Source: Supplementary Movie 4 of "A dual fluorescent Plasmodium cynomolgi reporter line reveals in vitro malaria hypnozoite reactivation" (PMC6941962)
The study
The authors made a two-colour reporter line of the monkey malaria parasite Plasmodium cynomolgi (M strain) to follow individual liver-stage parasites live in cultured primary rhesus macaque hepatocytes. Some liver stages grow into multinucleate schizonts; others, called hypnozoites, stay small and dormant.

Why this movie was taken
It gives an overview of one well of a 96-well plate over long-term culture under Matrigel. Both panels show the same area, GFP on the left and mCherry on the right. GFP is driven by the constitutive hsp70 promoter and is meant to mark parasites in general; mCherry is driven by the promoter of lisp2, a marker of parasites that have begun schizont development. Hepatocytes carry no reporter. Each image is stitched from fields taken on an Operetta high content imager (20x objective), daily or every other day. The printed day counts from sporozoite infection, from day 6 to day 22; only about 10 images are distinct. A yellow box, and an arrow in some frames, were added by the authors. Scale bar 500 µm.

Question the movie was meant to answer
How do size, GFP and mCherry signal of individual parasites in one well change over time in culture?

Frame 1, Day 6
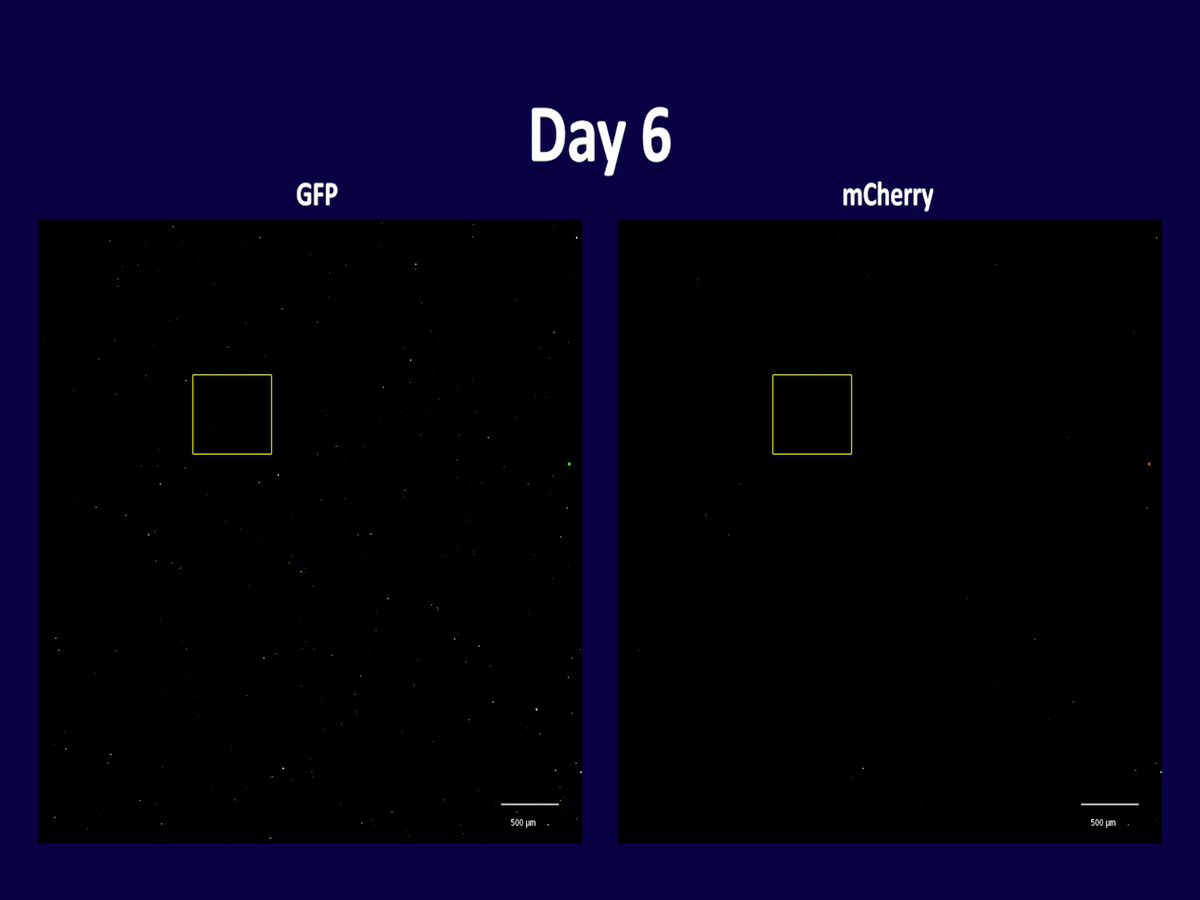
Each parasite here began as a sporozoite that invaded a rhesus hepatocyte and settled in a vacuole inside it, where it takes one of two courses. A schizont replicates its DNA, becomes multinucleate and eventually packages thousands of merozoites, whereas a hypnozoite stays small, keeps its single nucleus and can resume growth weeks later, which is how relapses arise. The hsp70-driven GFP should mark parasites on either course, while lisp2-driven mCherry should come on only once a parasite commits to schizont development. The hepatocytes carry no reporter and are not seen. Following one well to day 22 tests whether the two fates separate, and whether any small parasite later starts to grow.

At day 6 the well holds many scattered, small GFP-positive points, consistent with a sparse infection of single hepatocytes. Most have little or no mCherry, so few parasites show clear lisp2 activity. One larger, brighter parasite near the edge of the area is positive for both reporters and is probably an early schizont. The dim points could be hypnozoites or slow-starting schizonts, and some may be autofluorescent debris; at this magnification one time point cannot separate them. The boxed area shows no obvious bright parasite yet.

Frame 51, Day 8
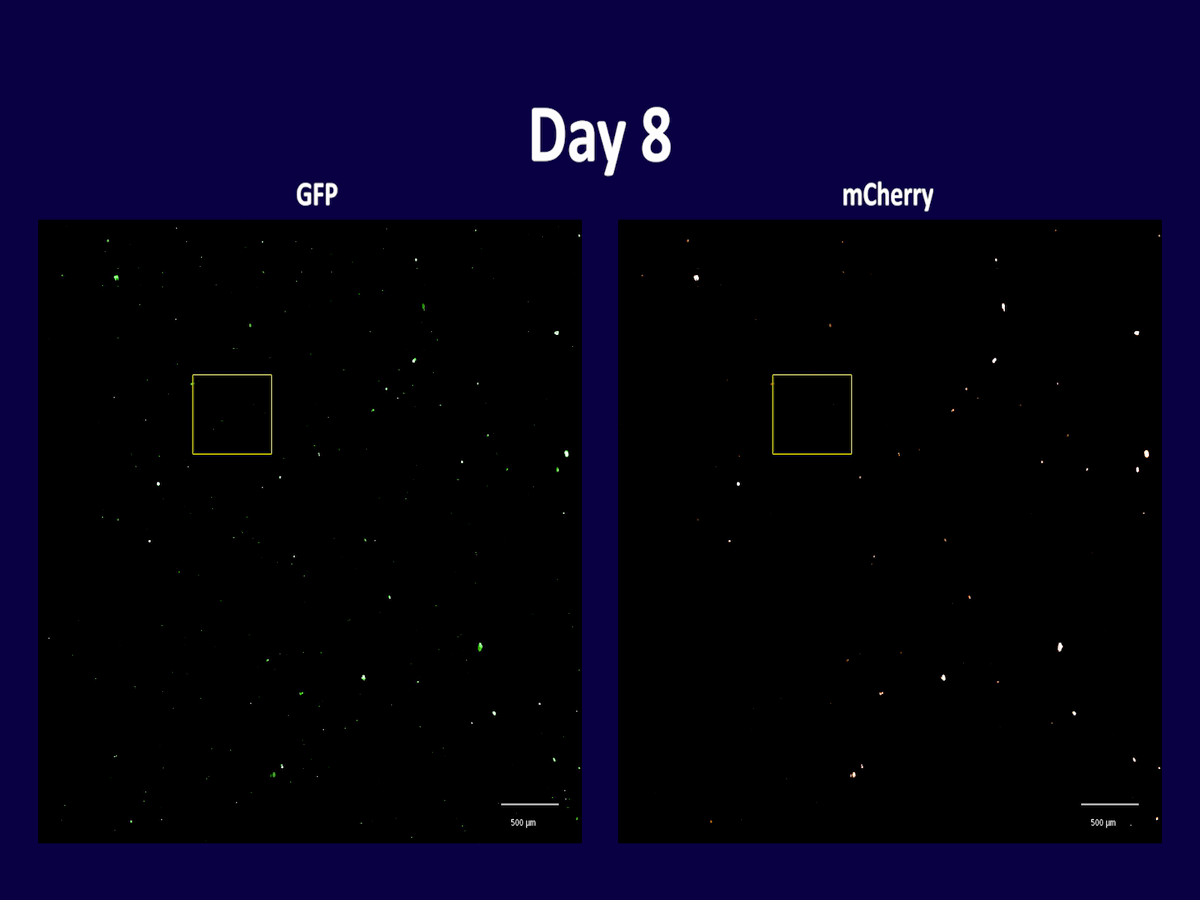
A subset of parasites has now gone into schizont development, and the two fates are starting to separate. Over two days, scattered parasites have grown from points to bodies probably tens of micrometres across, and these same parasites now have strong lisp2-driven mCherry that was faint or absent at day 6. Growth and lisp2 activation going together fits commitment to schizogony: repeated genome replication would supply more reporter gene copies, and a larger cytoplasm would hold more protein, so GFP would rise too. The brightest signals look saturated, which exaggerates size and hides differences between them.

Many other GFP points stay small with little or no mCherry, as expected of hypnozoites, though stalled parasites or debris remain possible. Some small points show weaker mCherry, perhaps schizonts that started late or are growing slowly. Growing and small parasites share the same well, so a well-wide culture difference is unlikely to explain the split. The boxed area still has no large, mCherry-bright parasite.

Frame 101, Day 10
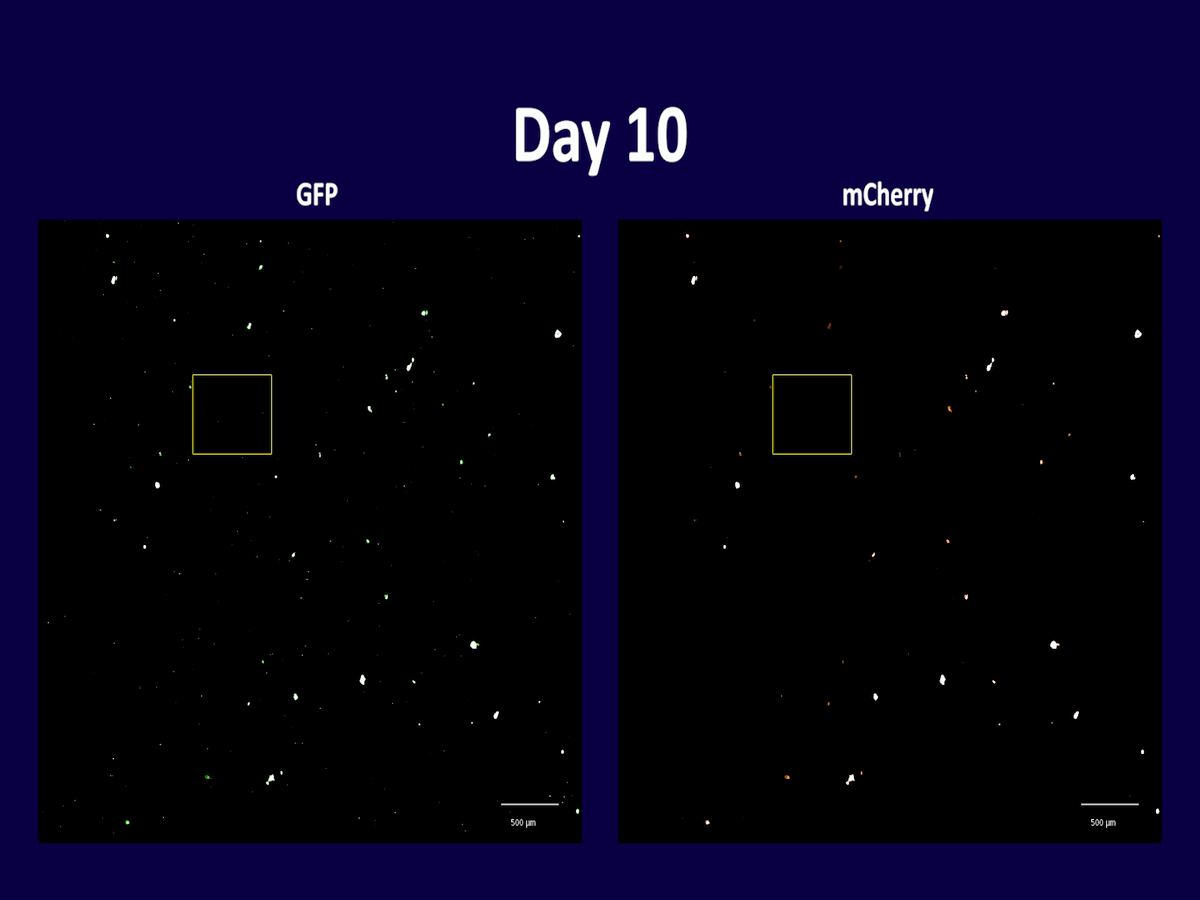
The schizont population is enlarging further and gaining late starters, so entry into schizogony looks staggered. Most parasites that were mCherry-bright at day 8 persist and many are now larger, as expected if genome replication and cytoplasmic growth continue. Several parasites that were small or weak in mCherry have joined them: both reporters rise as they grow, but lisp2-driven mCherry in some is still modest. Differences in invasion time can hardly explain such a lag, so they probably differ in when they commit or how fast they grow. Some large bodies are lobed or paired, perhaps irregular schizonts or neighbouring infected hepatocytes.

One large schizont near the edge, bright at day 8, has gone in both channels, while its smaller neighbour persists and has grown. It may have matured and released merozoites, or its hepatocyte may have died or detached; two-day sampling cannot tell.

Many GFP points remain small and lack clear mCherry, still compatible with dormancy, and the boxed area shows no growing parasite.

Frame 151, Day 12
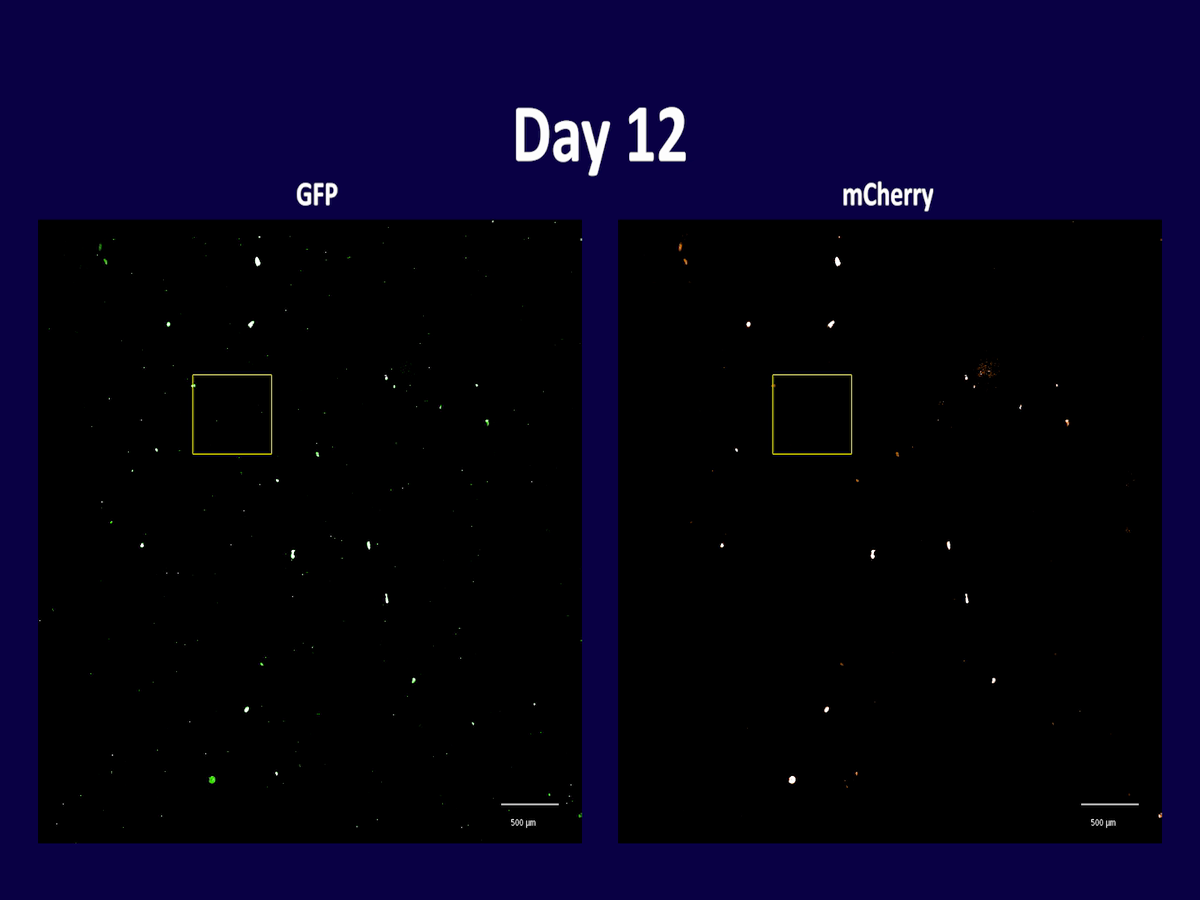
The first wave of schizonts is ending while later starters take its place. Most of the large, double-positive parasites of day 10 have vanished from both channels, yet many small GFP points remain and other schizonts grew, so loss of focus or general death of the culture is unlikely. The largest going first suggests maturation: the host hepatocyte breaks down and merozoites escape. Where the elongated, paired schizont lay there is now a faint spray of mCherry specks, fitting rupture with scattered merozoites or parasite fragments. Degeneration could look similar, and release itself was not captured.

Meanwhile several parasites with modest or weak mCherry at day 10 are now larger and strongly lisp2-positive, including two above the box and one near the bottom of the well. Schizogony is therefore staggered by days. Small GFP points without clear mCherry persist, as hypnozoites would. A small parasite on the box edge has brightened in GFP, with only weak mCherry; the box interior shows no growing parasite.

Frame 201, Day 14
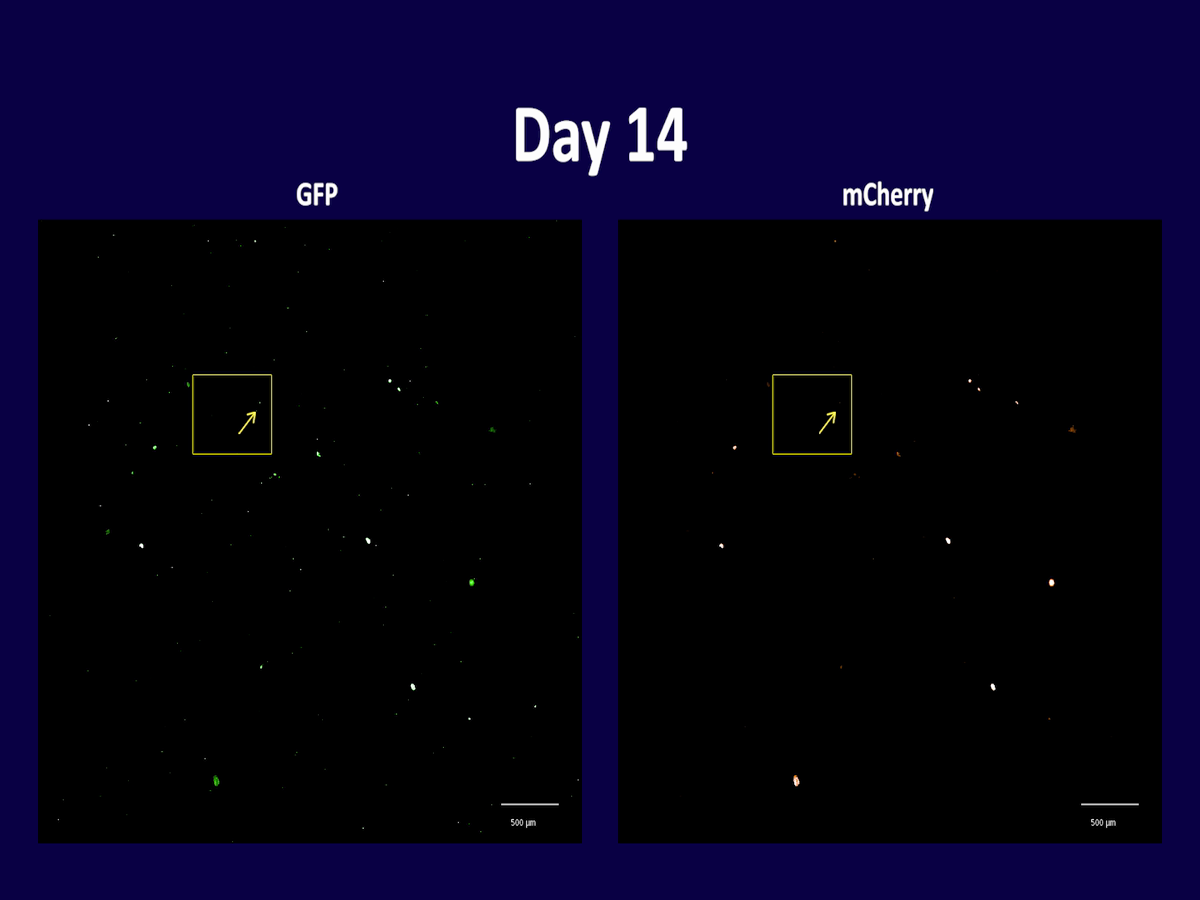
The second wave of schizonts is now ending too, with few replacements, so active schizogony in the well is declining. The three large, double-positive parasites above the box have disappeared from both channels, as have several in the lower half. Two of those above the box became large only by day 12, so their bright phase lasted just days, consistent with maturation and merozoite release, although death or detachment remains possible. The earlier mCherry spray has also cleared. A parasite near the far edge is now dim and ragged, and one below the box has become a few faint specks, suggesting rupture or degeneration.

Some schizonts persist, and a large double-positive body has appeared where none was evident at day 12. It may be a fast-growing late starter or a displaced infected cell.

Small GFP points remain widespread. The authors' arrow marks one inside the box with faint GFP and barely detectable mCherry, compatible with a hypnozoite but not proof of dormancy. The parasite on the box edge has dimmed rather than grown.

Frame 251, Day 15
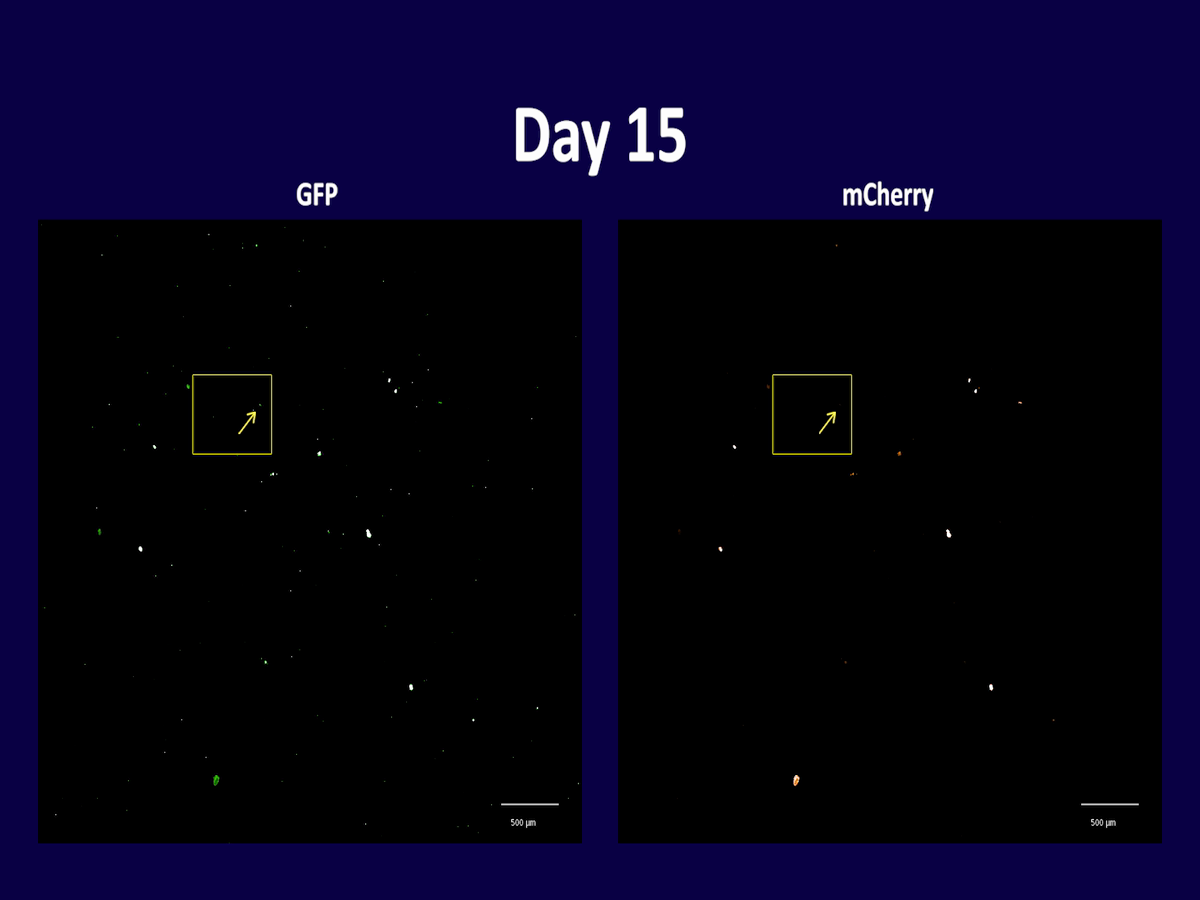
Parasite turnover continues, with few losses over this one-day interval. The large double-positive body that first appeared at day 14 has already vanished from both channels. Such a brief stay favours a loose or displaced infected hepatocyte over a fast-growing late starter, although rapid rupture is still possible. The ragged parasite near the far edge has also gone, as expected if it was already breaking down.

Most remaining schizonts persist. The one near the middle of the well looks larger and more elongated in both channels, so it is probably still growing. The lower of the pair right of the box has brightened in both, while the upper one and the parasite left of the box have changed little in total mCherry. The specks below the box are brighter rather than clearing, which weakens the case for complete rupture there; a damaged or slowly growing parasite may remain.

The arrowed parasite stays tiny, with barely detectable mCherry and no clear growth. One unchanged day fits quiescence, but cannot establish it.

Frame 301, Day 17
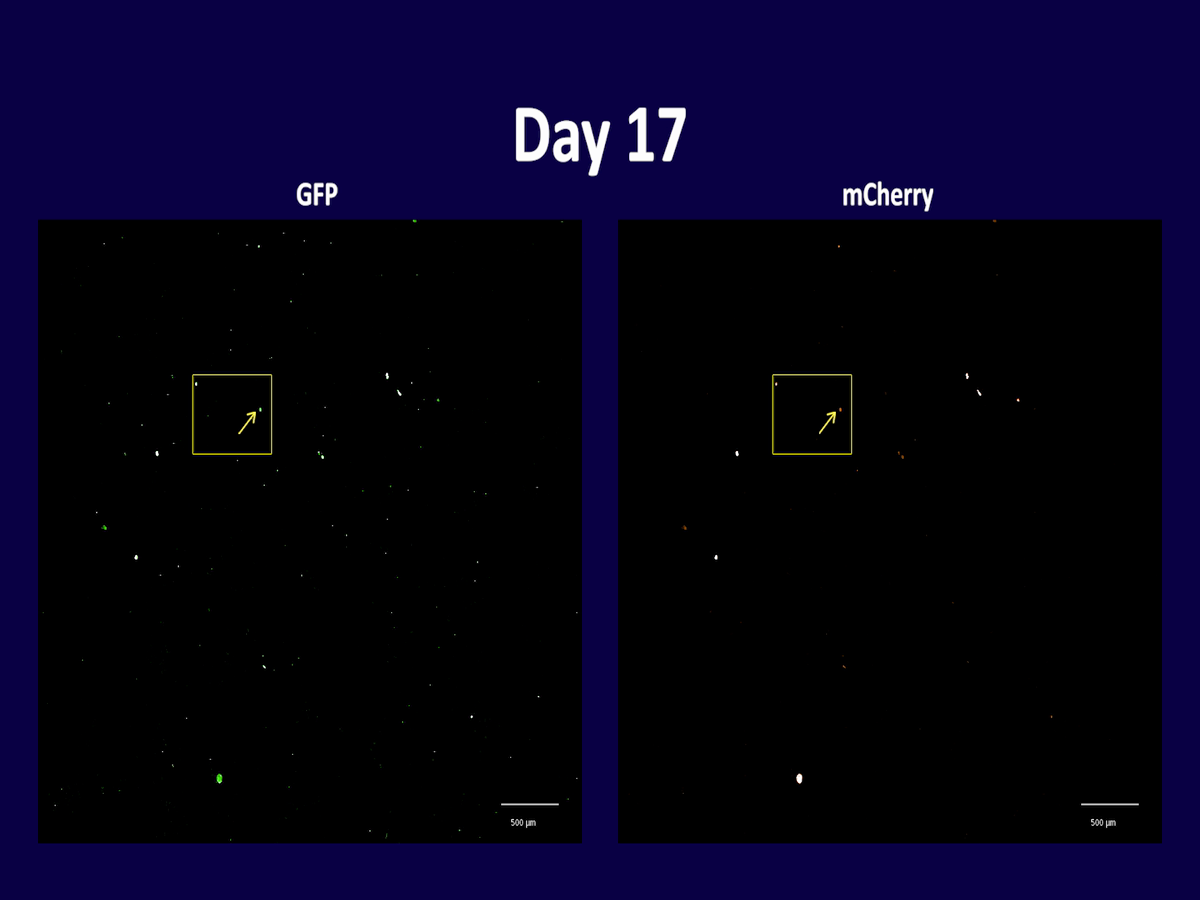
The arrowed parasite is starting to change after being still tiny at days 14 and 15. Its GFP signal has risen about fourfold and it now covers several times the area, with a weak but distinct lisp2-driven mCherry signal. Both rising together fits a quiet parasite entering schizont development, as a reactivating hypnozoite would. A very slow schizont remains possible. Most matched points are roughly 1.3 times brighter in this image, probably from focus or exposure, but that is far too little to explain this change.

It is not alone. The parasite at the box corner, until now only weakly mCherry-positive, has become strongly so, and one toward the far left has also gained mCherry. The pair right of the box and the parasite left of it have enlarged. The large schizont near the bottom is brighter but no wider, and the parasite beyond the pair has brightened no more than the field, so neither shows real growth.

Meanwhile the large mid-well schizont and another below it have vanished from both channels. The mid-well one was therefore probably near its end at day 15, through either merozoite release or host-cell loss. The specks below the box have largely faded, restoring the case for breakdown. Many small GFP points still lack clear mCherry.

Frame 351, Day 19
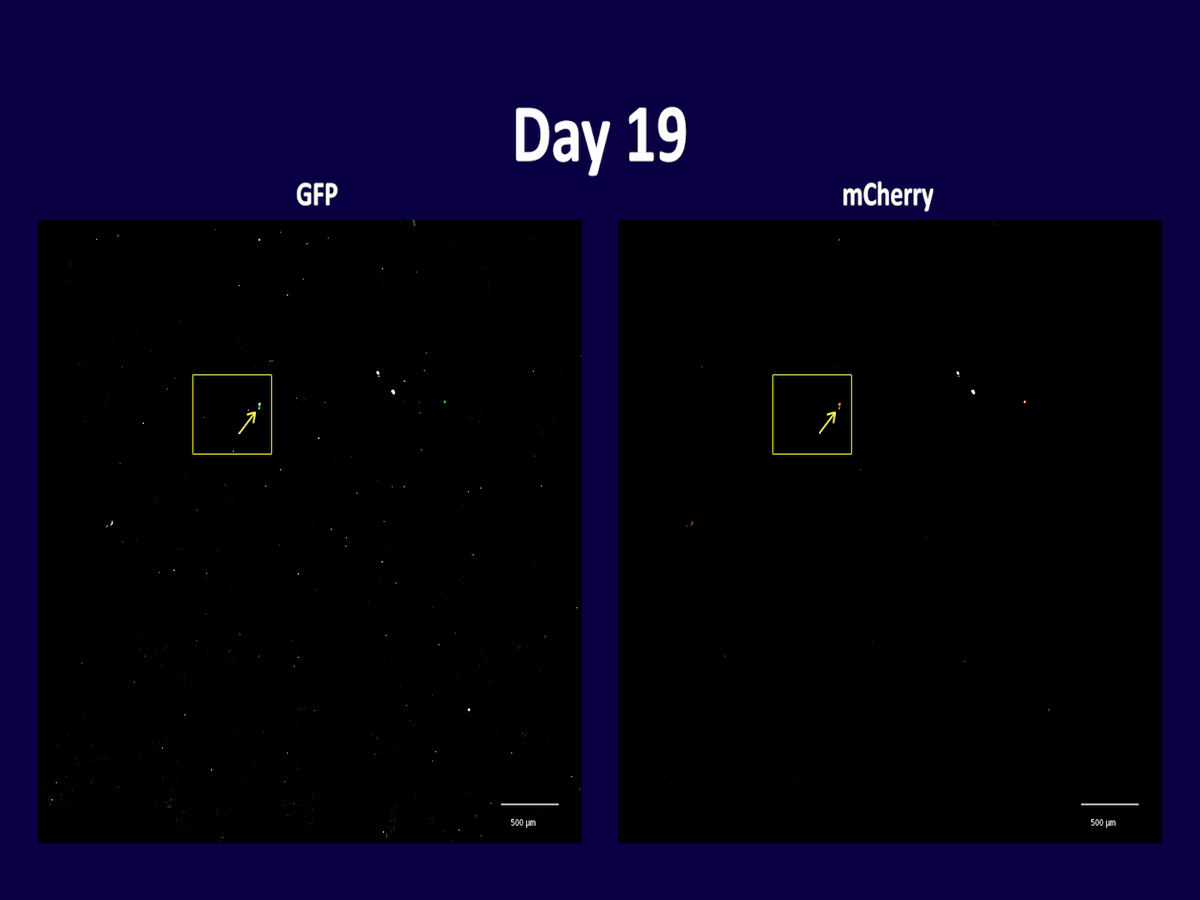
The arrowed parasite is continuing along the schizont path. It is larger and more elongated in GFP, and its lisp2-driven mCherry has nearly doubled, so the day 17 rise was not just a focus effect. Since it was still tiny fifteen days after infection, this sustained growth makes reactivation of a hypnozoite more likely, although a very delayed schizont cannot be excluded.

Established schizonts are being lost around it. The large one near the bottom, the two bright ones left of and below the box, and the slow, weakly mCherry-positive parasite just right of the box, already in two pieces at day 17, have gone from both channels, through merozoite release, degeneration or host-cell loss. The parasite at the box corner has also gone without ever becoming large, so death or detachment is more likely there than maturation. The far-left parasite looks split and may be breaking down. Of the pair right of the box, the upper is smaller and the lower rounder; the parasite beyond them keeps its mCherry. Many small GFP points persist without clear mCherry, so most have not joined the late growth, though a faint GFP haze in the lower well, probably background, makes the dimmest points there unreliable.

